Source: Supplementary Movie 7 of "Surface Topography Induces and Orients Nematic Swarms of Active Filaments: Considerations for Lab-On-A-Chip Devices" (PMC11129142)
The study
The authors etch shallow trenches (about 200 nm deep) into glass coverslips, coat them with the myosin motor fragment heavy meromyosin, and film dense layers of actin filaments gliding on them. No cells are present: both proteins are purified from rabbit skeletal muscle. They vary trench spacing, trench shape and ATP, the motors' fuel, and compare with simulations.

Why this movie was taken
It belongs to the experiments on ATP concentration, used to change propulsion. The trenches are straight and parallel (vertical in the paper's figures), with 20 µm spacing. ATP is raised; the matching figure gives 1 mM, against 0.1 mM in its comparison. Green shows actin filaments labelled with fluorescent phalloidin (Alexa Fluor Plus 647, displayed in green); brighter means more actin. Single panel, 100× objective. The printed clock runs from 00:00 to 16:00, apparently min:s, and a label marks a part "~15 min later". Frame interval not stated. Scale bar 20 µm.

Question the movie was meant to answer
At high ATP, how are the actin filaments arranged and how do they move relative to the trenches over time?

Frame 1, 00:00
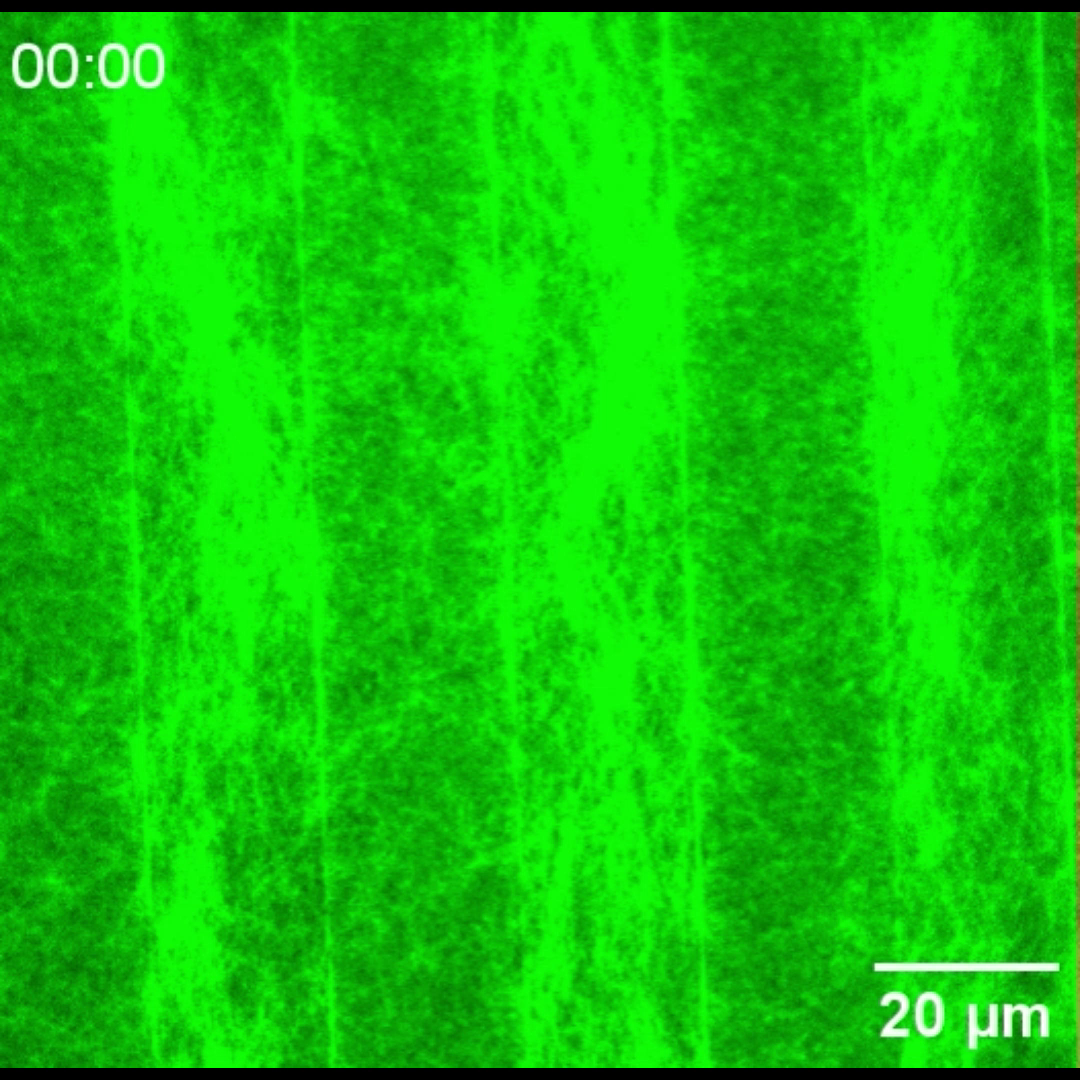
This is a stripped-down muscle motor system: purified actin filaments lying on glass coated with heavy meromyosin, the two-headed motor part of myosin. Each head binds actin, swings and lets go when it takes up new ATP, so many heads together push a filament lengthwise, with its pointed end leading. Phalloidin stabilises the filaments, so local gains or losses of signal should mainly reflect filaments moving rather than growing or shrinking. In other dense gliding assays, collisions align neighbours into streams. Here, raised ATP should shorten head attachment and speed gliding, testing whether shallow trench walls still steer fast filaments.

Actin is already unevenly distributed. Dense bands about 20 µm wide, saturated in places, alternate with sparser ones of similar width, so the dense bands recur about every 40 µm. Thin, straight lines of actin border the bands, probably filaments guided along the trench walls. Within the dense bands, filaments form patchy streams mostly running lengthwise, some slanting from one edge toward the other; in the sparse bands they form a fine mesh with little shared direction. The paper describes such bands, in a companion movie of similar pattern, as nematic and lying in the trenches, so the dense bands here are probably trench floors and the sparse ones ridges. Nematic means aligned along one axis with filaments free to run either way, but a still cannot show speed or polarity, so whether these streams move one way or both remains open.

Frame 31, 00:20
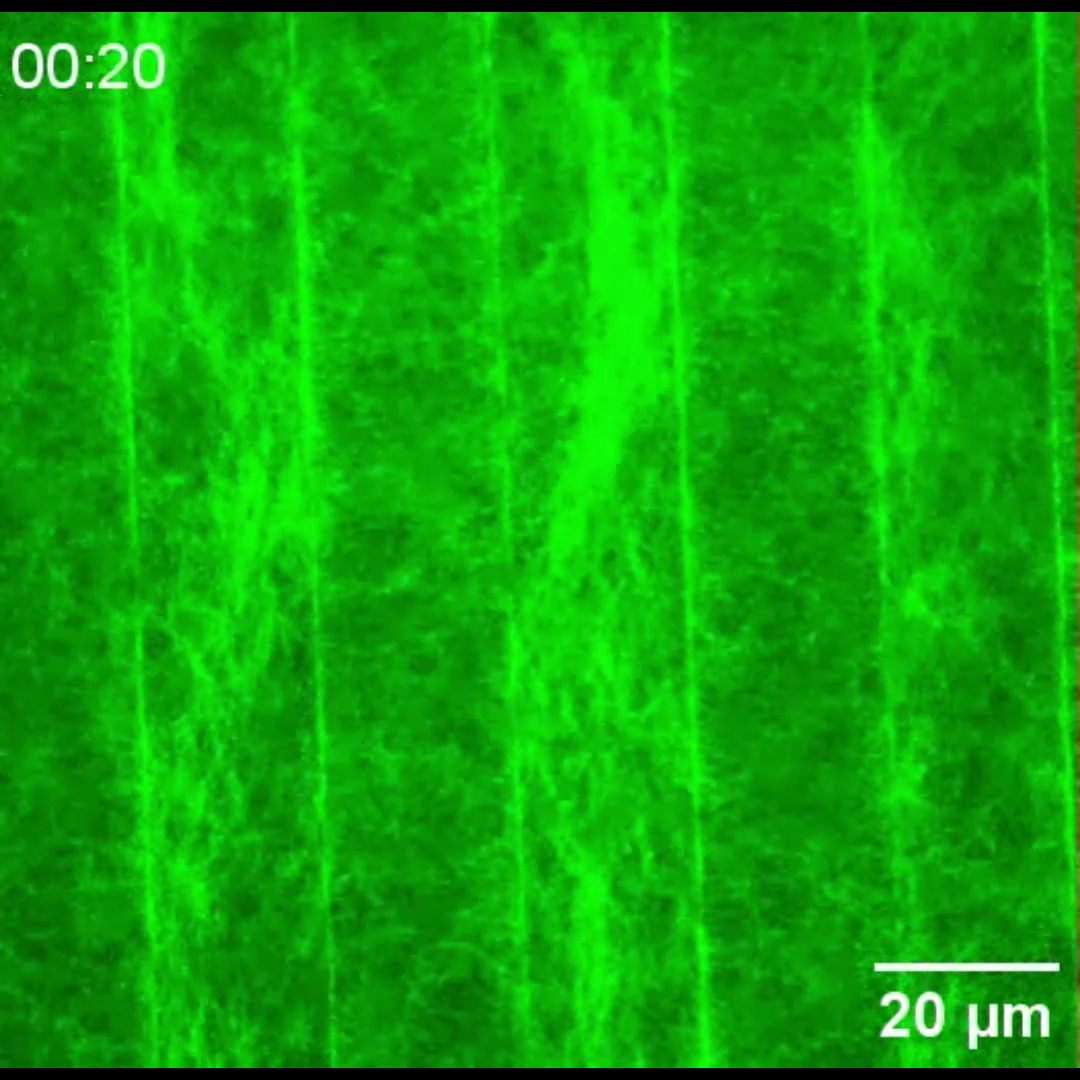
The gliding filaments reshape their streams within seconds, while the trench walls hold still, but the three trenches do not fare alike. The right-hand trench loses nearly all its surplus and ends about as bright as the ridges, with wisps along one wall. In the leftmost trench, the broad slanted stream breaks down, leaving a bent, looser one that reaches the far wall and angles back, as if the wall redirects filaments rather than letting them cross. The central trench keeps a compact stream slanting from near one wall toward mid-trench, and stays about a quarter brighter than the ridges.

The whole field also dims smoothly, the ridges by about 15% in 20 s, which is best explained by bleaching; the fading of the central trench alone therefore does not show that filaments left it. The uneven loss in the other two does. Their actin does not build up on the ridges, so it probably glides along the trenches and out of view, or detaches. At a few µm/s, speeds seen in other assays, filaments could cross much of this field in 20 s. The thin lines persist where they were, supporting their link to trench walls. Net travel direction remains unresolved.

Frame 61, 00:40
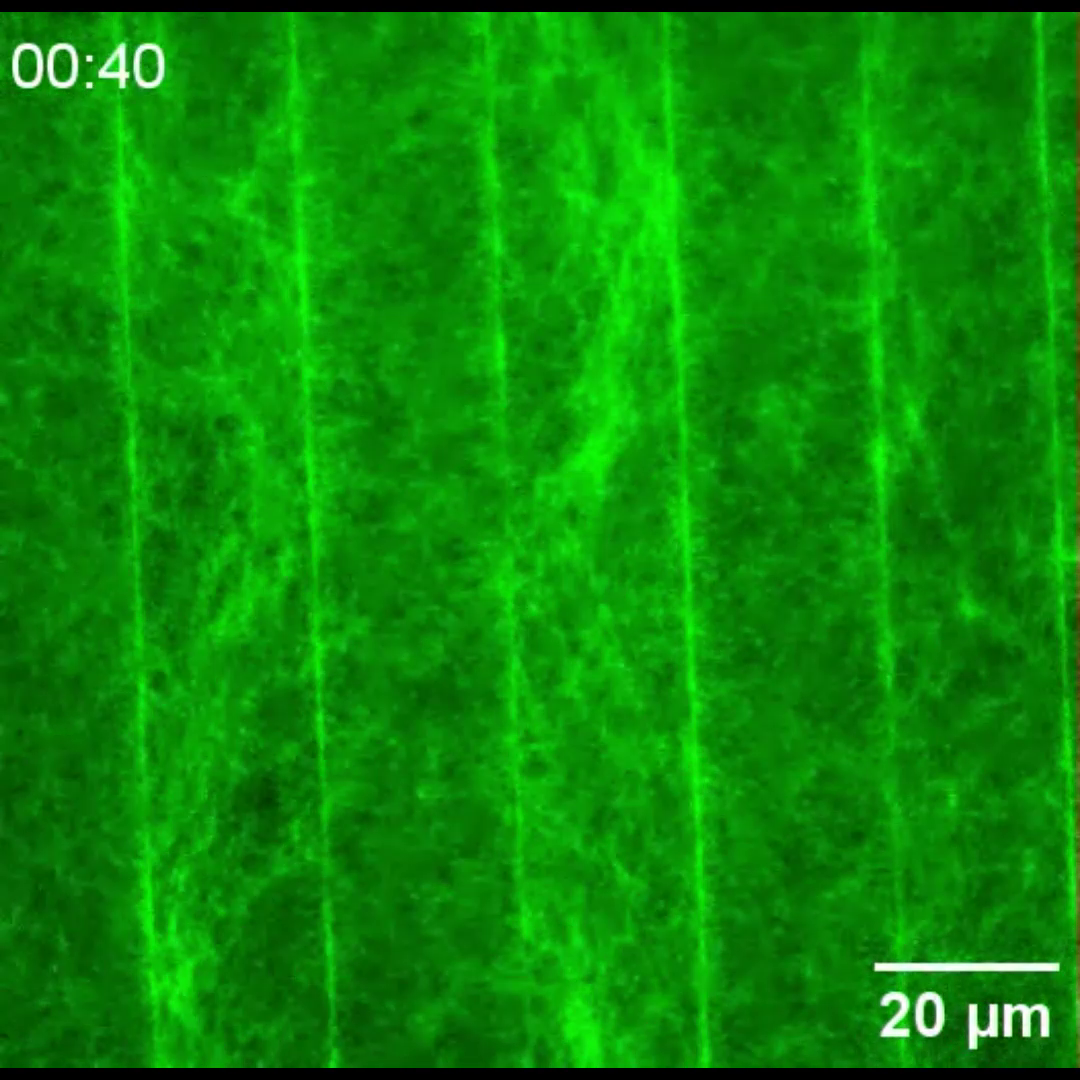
The filaments in the central trench hold their gathering while those in the other two disperse. The central stream stays compact until about 00:33, then loosens within seconds into a fainter, slanting stream whose upper part leans against one wall. Yet this trench remains about a quarter brighter than the ridges, so the filaments probably spread out inside it rather than leaving. If filaments glide at a few µm/s they should cross most of this stream within seconds, so it is probably a traffic lane that lasts only while filaments keep feeding in. In the leftmost trench the stream disperses into wisps, with a small patch left beside one wall, and its surplus over the ridges falls by about a quarter. The right-hand trench is now no denser than the ridges.

The ridges go on dimming along the same smooth curve as from the start, as expected of steady bleaching. Against this background, actin along the walls stands out more clearly, suggesting wall guidance outlasts streams within the trenches. Net travel direction still cannot be read.

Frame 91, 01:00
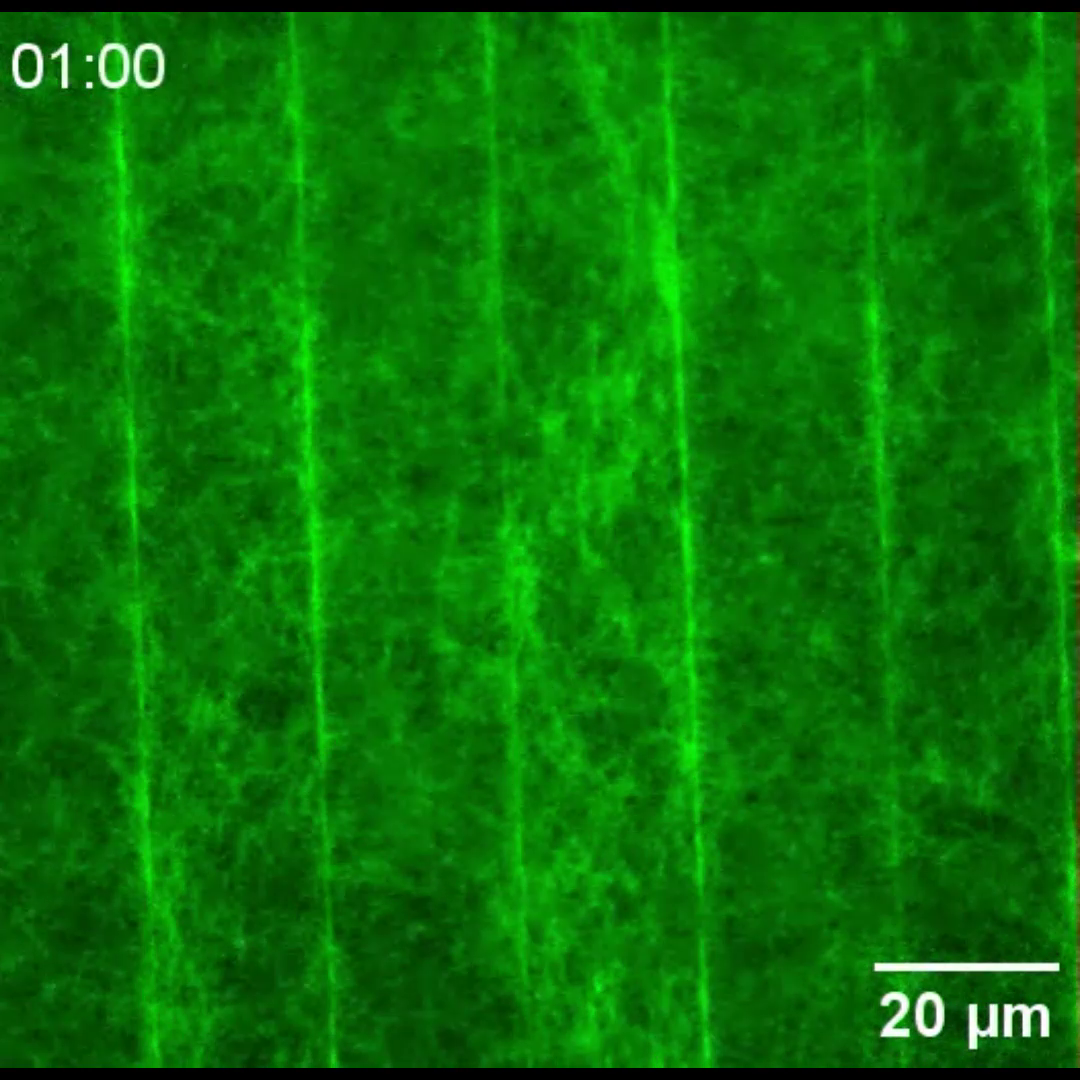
The gliding filaments keep one slanted lane running in the central band for a while, then it comes apart. Until about 00:50 the stream stays narrow and anchored at the right-hand wall in nearly the same place. At several µm/s, the speed known from other assays, a filament would cross it in about 10 s, so new filaments probably kept replacing those leaving. From about 00:53 it spreads into a looser net reaching the opposite wall, and by 01:00 it has broken into a mid-band patch and denser actin against both walls. Too few filaments may now be colliding to hold a shared heading.

In the leftmost band, the wall-side patch gathers again around 00:50–00:53, then thins, so local density fluctuates rather than simply decaying.

The wall lines hold position, but their brightest and faintest stretches change, most clearly beside the rightmost dense band. Walls thus probably act as tracks with changing traffic, not fixed deposits of actin. Travel direction remains unresolved.

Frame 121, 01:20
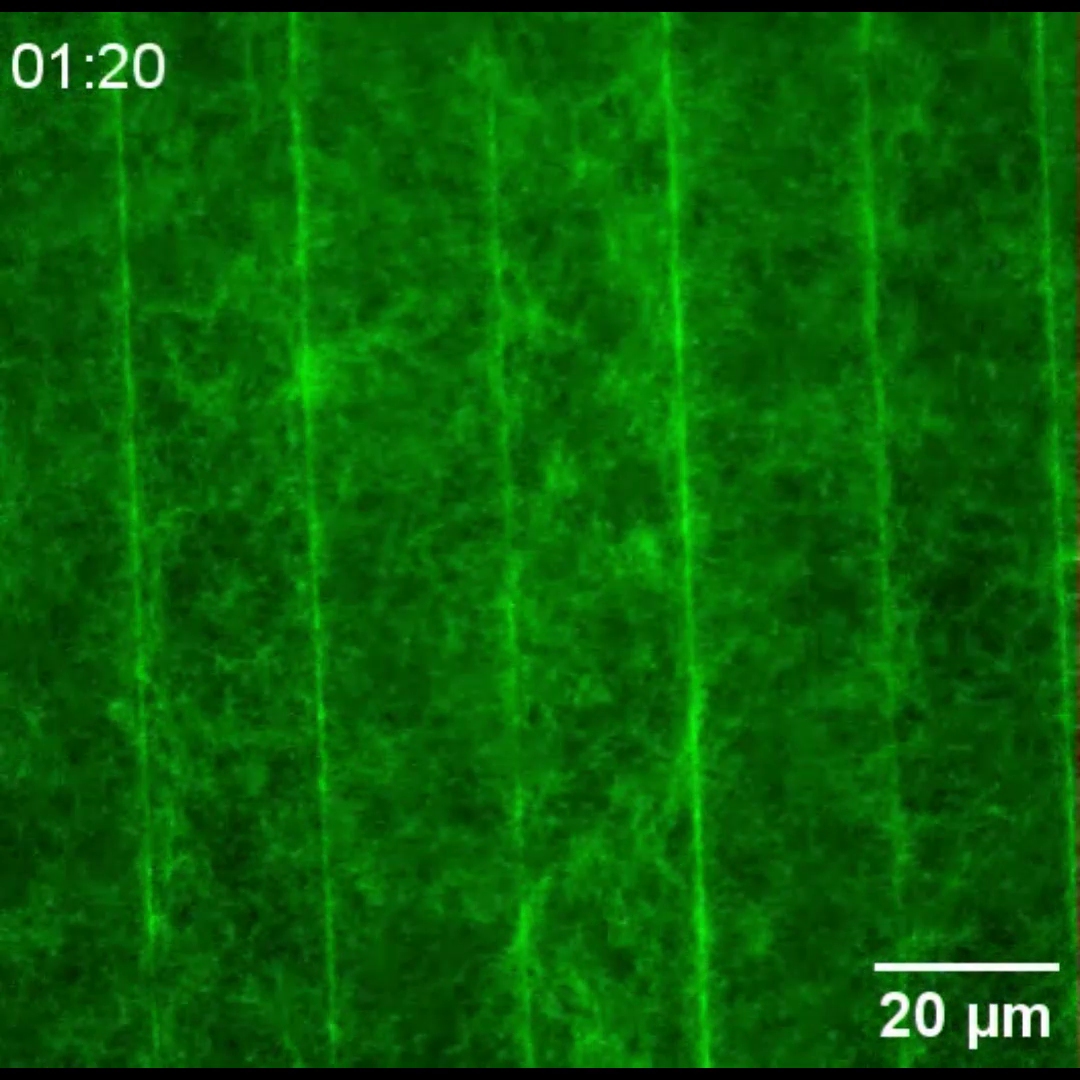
The actin filaments no longer sustain one long lane in the central band; they gather into short-lived clusters and slanted links between its walls. At 01:03 a thin strand still joins the two walls, but by 01:06 it has loosened. A cluster sits against the left-hand wall around 01:13–01:16, with a faint slanted trail toward the other wall, and has dispersed by 01:20, when a looser link with the same slant appears lower down. Collisions probably still align filaments locally, but too few follow to maintain a lane.

Elsewhere, filaments remain a sparse, poorly aligned mesh, while the wall lines persist and their densest stretches keep changing. At 01:20 a patch straddles the right-hand wall of the leftmost band, so some filaments may cross it; this weakens my earlier suggestion that walls redirect filaments rather than letting them cross. Net travel direction is still unreadable, since clusters cannot be followed reliably.

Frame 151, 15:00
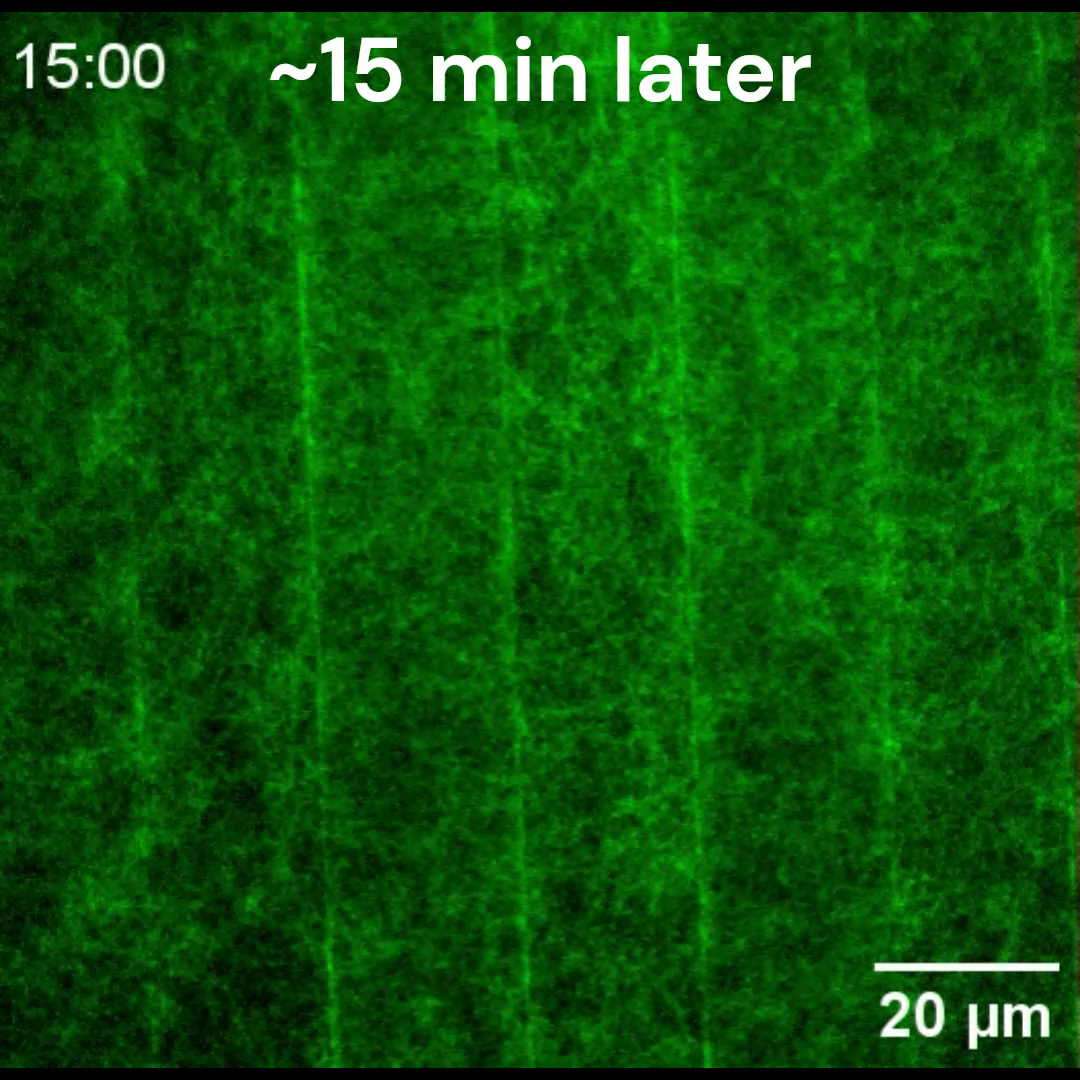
The filaments finish losing their trench-bound order, in two steps. Up to 01:39 the earlier regime continues: clusters form and disperse within seconds and the wall lines stay nearly continuous, but the trenches lose what surplus they had. By then the leftmost and right-hand trenches are slightly dimmer than the ridges, and only the central one is still somewhat brighter. By 15:00 a fine, poorly aligned mesh covers trenches and ridges alike, with more actin toward the right-hand side and less toward the left, a gradient that ignores the pattern. The wall tracks are more broken, the leftmost reduced to patches, while the next one is hardly changed. Guidance is thus patchier in this one frame.

The average signal is almost the same on both sides of the gap, although it was fading steadily before it. If the display was not rescaled, the light was probably off in between and the field kept most of its actin, so large-scale detachment is unlikely. In other gliding assays, motors break filaments in the first minutes (PMC4995457). Shorter filaments would align less at collisions, so breakage is a plausible cause, but individual lengths cannot be resolved here. ATP depletion could also change motility, and one frame cannot show whether filaments still glide.

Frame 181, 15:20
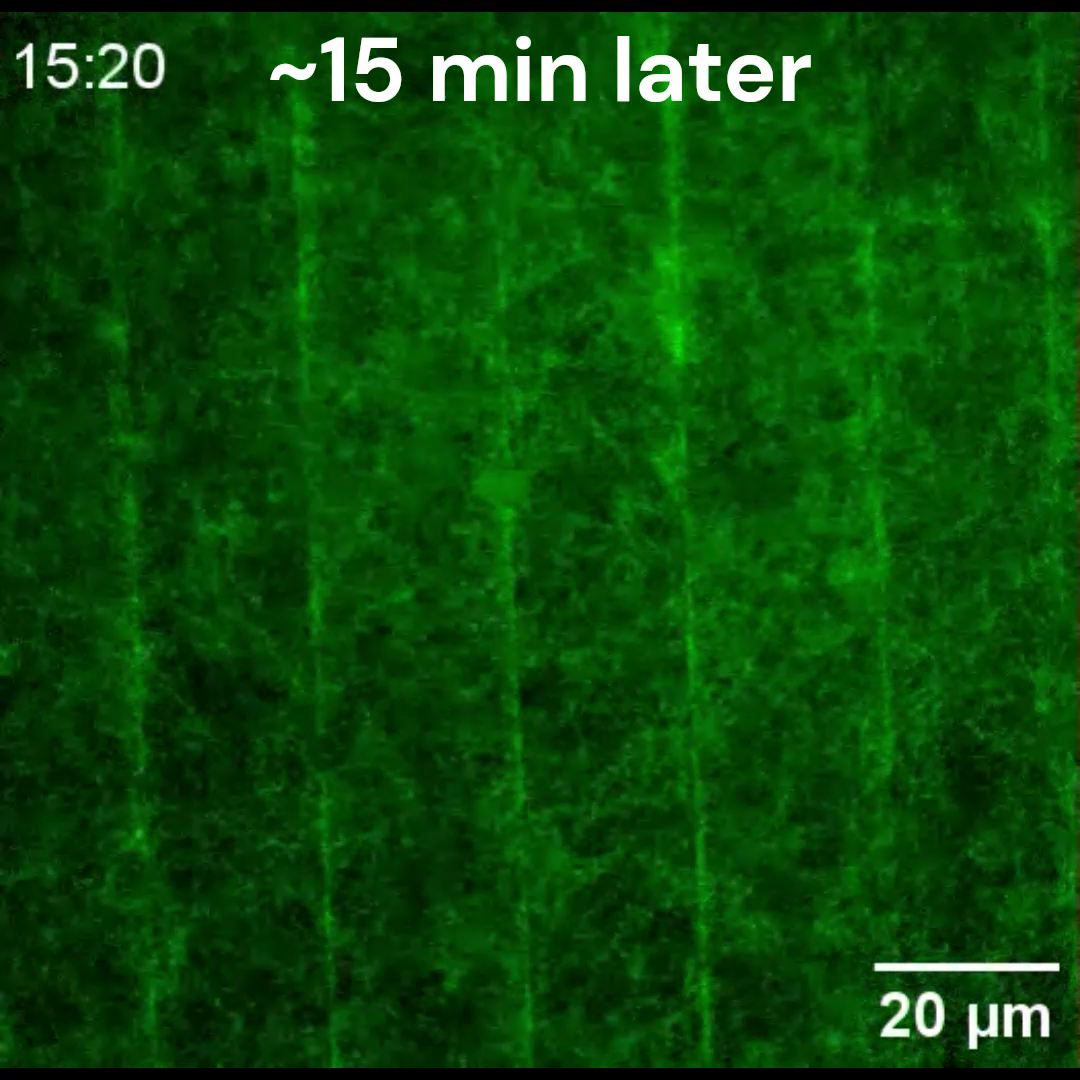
The actin filaments are still being redistributed about 15 minutes on, so at least some motors probably still have ATP; complete fuel exhaustion would have frozen the pattern. The fine pattern of the mesh is replaced within a few seconds, no more slowly than at the start of the movie, so there is no sign that gliding has slowed. Over about 10 s, the leftmost wall line regains actin along most of its length and then becomes patchy again, and dense stretches on the other walls keep changing place. A frayed wall can therefore refill, and its gaps are momentary.

Between the walls, filaments remain a poorly aligned mesh. Small clusters and slanted links appear beside the third and fourth walls and disperse within seconds, and at 15:20 a dense patch lies on the fourth. Brief local alignment thus survives without growing into a lane. In other dense assays, such clusters come and go as unstable seeds before large-scale order (PMC5489493); whether these are seeds or leftovers cannot be told here. The walls supply the only lasting order, though travel direction remains unreadable.

